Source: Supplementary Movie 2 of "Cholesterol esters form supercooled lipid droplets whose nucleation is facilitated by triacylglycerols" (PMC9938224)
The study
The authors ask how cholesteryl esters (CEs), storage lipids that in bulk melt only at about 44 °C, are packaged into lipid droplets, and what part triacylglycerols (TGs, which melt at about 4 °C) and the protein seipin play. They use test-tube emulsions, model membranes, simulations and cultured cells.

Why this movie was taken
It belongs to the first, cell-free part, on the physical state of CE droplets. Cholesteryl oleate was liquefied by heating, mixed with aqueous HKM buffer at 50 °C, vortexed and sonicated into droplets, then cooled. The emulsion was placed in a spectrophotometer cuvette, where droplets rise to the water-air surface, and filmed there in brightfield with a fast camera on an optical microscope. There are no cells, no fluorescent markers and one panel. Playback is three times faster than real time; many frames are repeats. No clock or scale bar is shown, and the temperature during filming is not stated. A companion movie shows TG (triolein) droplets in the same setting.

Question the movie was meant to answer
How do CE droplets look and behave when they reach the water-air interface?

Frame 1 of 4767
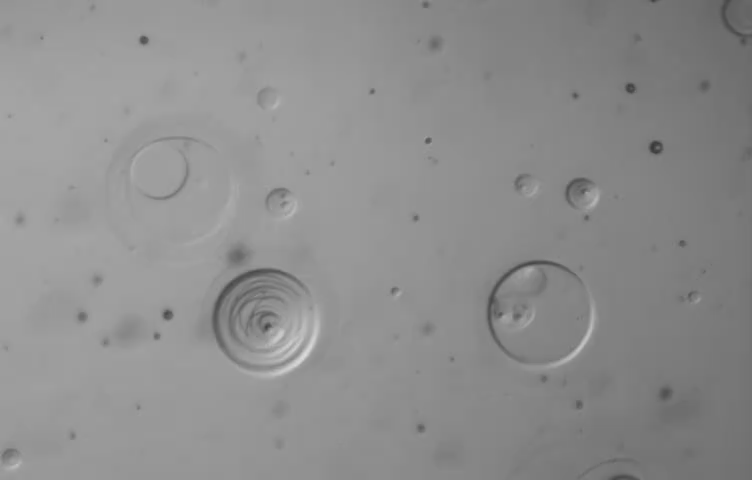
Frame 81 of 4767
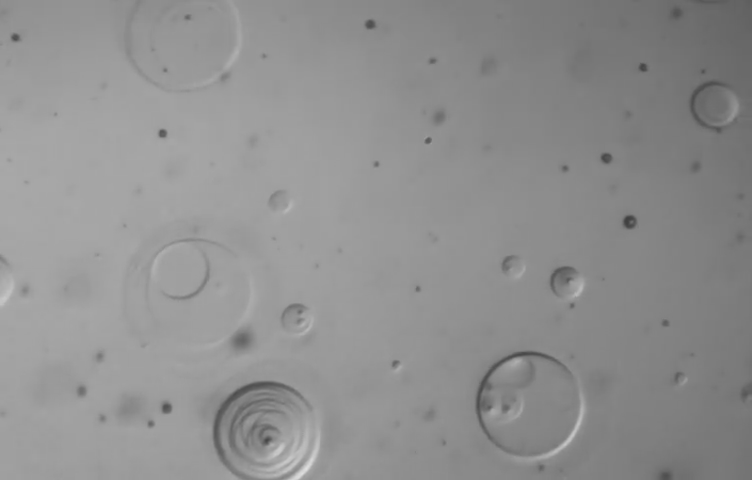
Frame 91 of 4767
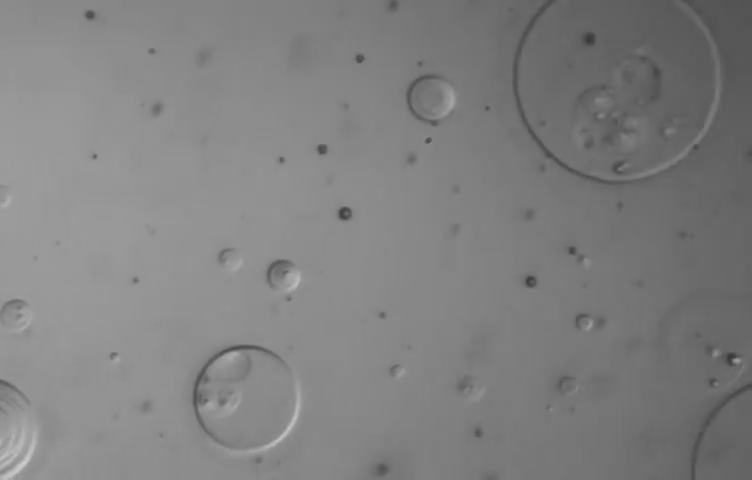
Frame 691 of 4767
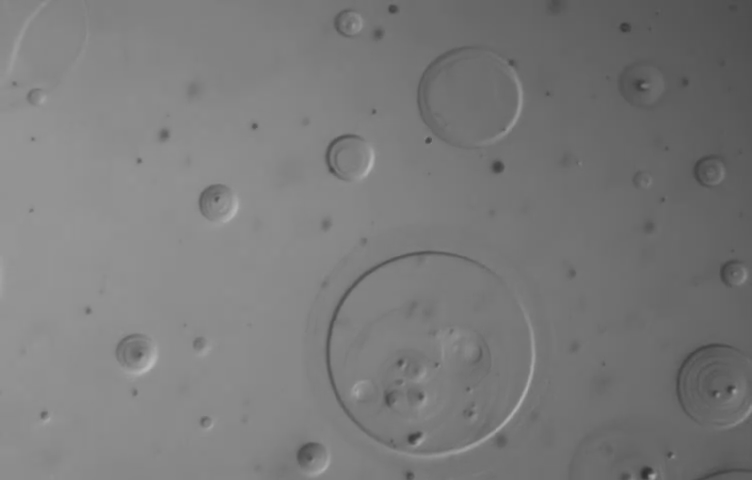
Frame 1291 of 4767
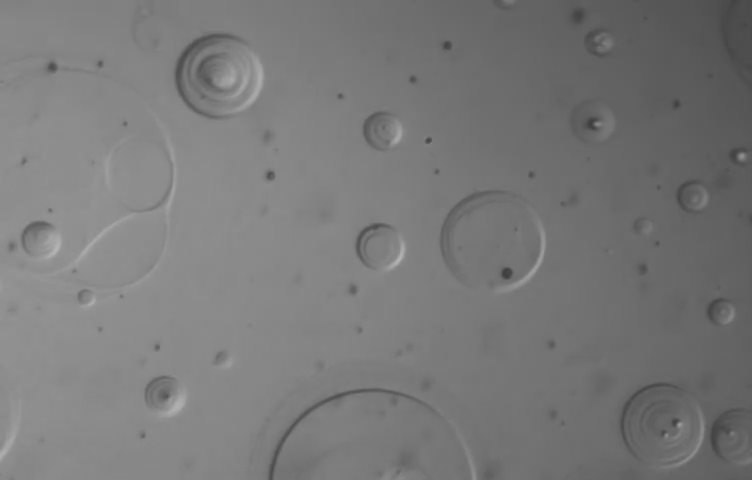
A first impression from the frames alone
Rings develop in a fresh cholesteryl oleate lens only after it has stopped spreading. At frame 137 this ester is a compact dark particle. By 273 it is a wider lens that looks like a smooth cone with a dark apex, and it still does at 409. By 545 faint rings appear, and by 681-817 there are several fine rings at nearly the same outer width. The notes treat rings as possible leftovers of spreading. This order suggests instead that a smooth slope breaks into steps during slow relaxation. Layered (smectic) liquids are known to hold thickness steps that can bunch, so this would be a kinetic sign of order that brightfield can follow. A slow change of focus is the main alternative.

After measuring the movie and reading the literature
One oil lens spread first, ringed later
In one of ten cholesterol-ester droplets seen bursting onto the water surface, the lens reached full width at once, went from rough to a smooth cone, and only afterwards developed concentric rings; ordinary fat droplets stayed smooth.

What could not be tested comes first. This movie has no polarised light, height map or temperature, so layered order and step bunching are untested here. The full sequence is clear in 1 of 10 bursts.

When a cholesteryl oleate droplet breaks through the water surface it opens into a floating lens. The paper reports 'onion rings' and calls them reminiscent of unstable liquids. Are they made by spreading, or later?

In the lens picked by the first reader they come later. A compact particle at frame 137 is a full lens by 145, and its radius stays at 21.6 to 22.7 px up to 273. It is mottled at 145-153, a smooth cone at 161-209, then ringed. Inner ring prominence is about 0 to 185, 1.25 at 249, 2.8 at 441 and 3.65 at 601, then mostly 2.2-3.1. Onset is earlier than stated, and only two or three rings are resolved. A nearby lens gains rings by merging at 593-601, a separate route.

Focus is the main rival. It changes near onset, when lens D's ring sharpens by a fifth, and again near 441-500, when lens B rises with A. Exact onset is therefore insecure. But D and B show inner rings while A is smooth, and between 249 and 441 D is flat and B falls while A's ring more than doubles. Blur matched to D leaves over half of A's late ring contrast. A coarser whole-annulus measure shows almost no trend at 233-545, which counts against.

Repetition is weak: one partial case (2625), one weak (2313), one that left view (617), and six with no such sequence, including steep lenses that stay smooth. Triolein lenses stay smooth after 12 sudden-change hits, some duplicates. Movie 3 looks like the same field later, with rings persisting.

The best reading is slow relaxation of a layered liquid into steps, at about even odds. Smectic order is known from the paper's polarised images of emulsion droplets. The nearest opened paper shows smectic cones becoming concentric rings on a heated solid, driven by loss of material. What is left as new is the sequence in one floating cholesteryl ester lens after a burst.

The source paper's Fig. 1 gives stills of a ringed and a smooth lens but no time course, and I found none in the supplement passages searched. This is a modest, single-lens addition to known smectic behaviour.

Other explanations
1. Focus drift as the sole cause (about 15%). For: a focus change at about 209-249 sharpens D's inner ring from 4.5 to 5.4 and H from 2.2 to 2.6 exactly as A's ring first appears; a second at about 441-500 raises B (5.55 to about 7.1) and A (2.8 to 3.5) together. Blurring the frame-313 image by about 1 px, enough to match the first change, lowers A's ring from 1.27 to 0.76, so a faint ring before 217 could be partly hidden and the exact onset is not secure. Against: that blur leaves 2.1 of 3.65 in the frame-601 image; erasing rings needs over 2 px, which would cut D to below 2.8 when 4.5 was measured. B's inner step and D's ring are visible while A is smooth. Gaussian blur is only a model of defocus.
2. Leftover flow or capillary instability from the burst (about 10%). Against: rings grow over hundreds of frames after spreading ends and persist.
3. Coalescence or swallowed droplets (about 5% for A). It happens in B at 593-601; none seen in A's montage to frame 1089.
4. A phase change, focal-conic reorganisation or an ordering surface film after spreading (about 15%). Not testable without polarisers and temperature.
5. Video compression (under 5%): mottling is resolved at 145-153, before the smooth stage.

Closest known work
Nearest opened paper: PMC4725769 (passages read): heated smectic A films on a solid become conical pyramids and then concentric rings 0.1-1 micrometre wide, by sublimation and anchoring. Same: cone to concentric rings in a layered liquid. Different: solid substrate, heating and mass loss, other compound. What is left as new: the sequence in a single floating lens of supercooled cholesteryl oleate after a burst, in one clear case.
PMC5459947 (passages read): smectic 8CB films on water, focal conic domains through intermediate states on cooling; no ring growth in a lens in the passages read.
PMC9938224 (source, passages read): rings in CE, none in TG, no kinetics.
PMC11008238 (abstract only): terraces on annealed block-copolymer films. PMC9607156 (abstract only): simulations of the sterol-ester phase change.
From general knowledge, not checked: stepped smectic droplets, step bunching in smectic menisci, stepped lamellar block-copolymer drops.

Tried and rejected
First event search gave no output and was rewritten. Rim-harmonic centring failed before frame 201; early radii discarded. The first rms ring metric was sensitive to centring and, for B, to a neighbour entering the mask. One stacking run crashed on a lost track. Whole-annulus energy was insensitive and is counted as evidence against. A non-axisymmetry index gave 2625 a noisy fall (0.64 to 0.40-0.48), 2313 a rise (0.43 to 0.63 by +368) and 617 a rise (0.20 to 0.34); masks jump, so it does not support repetition. Ring prominence over time was quantified only for A. Frame rate not recovered, so no times in seconds; only every 8th frame was available.

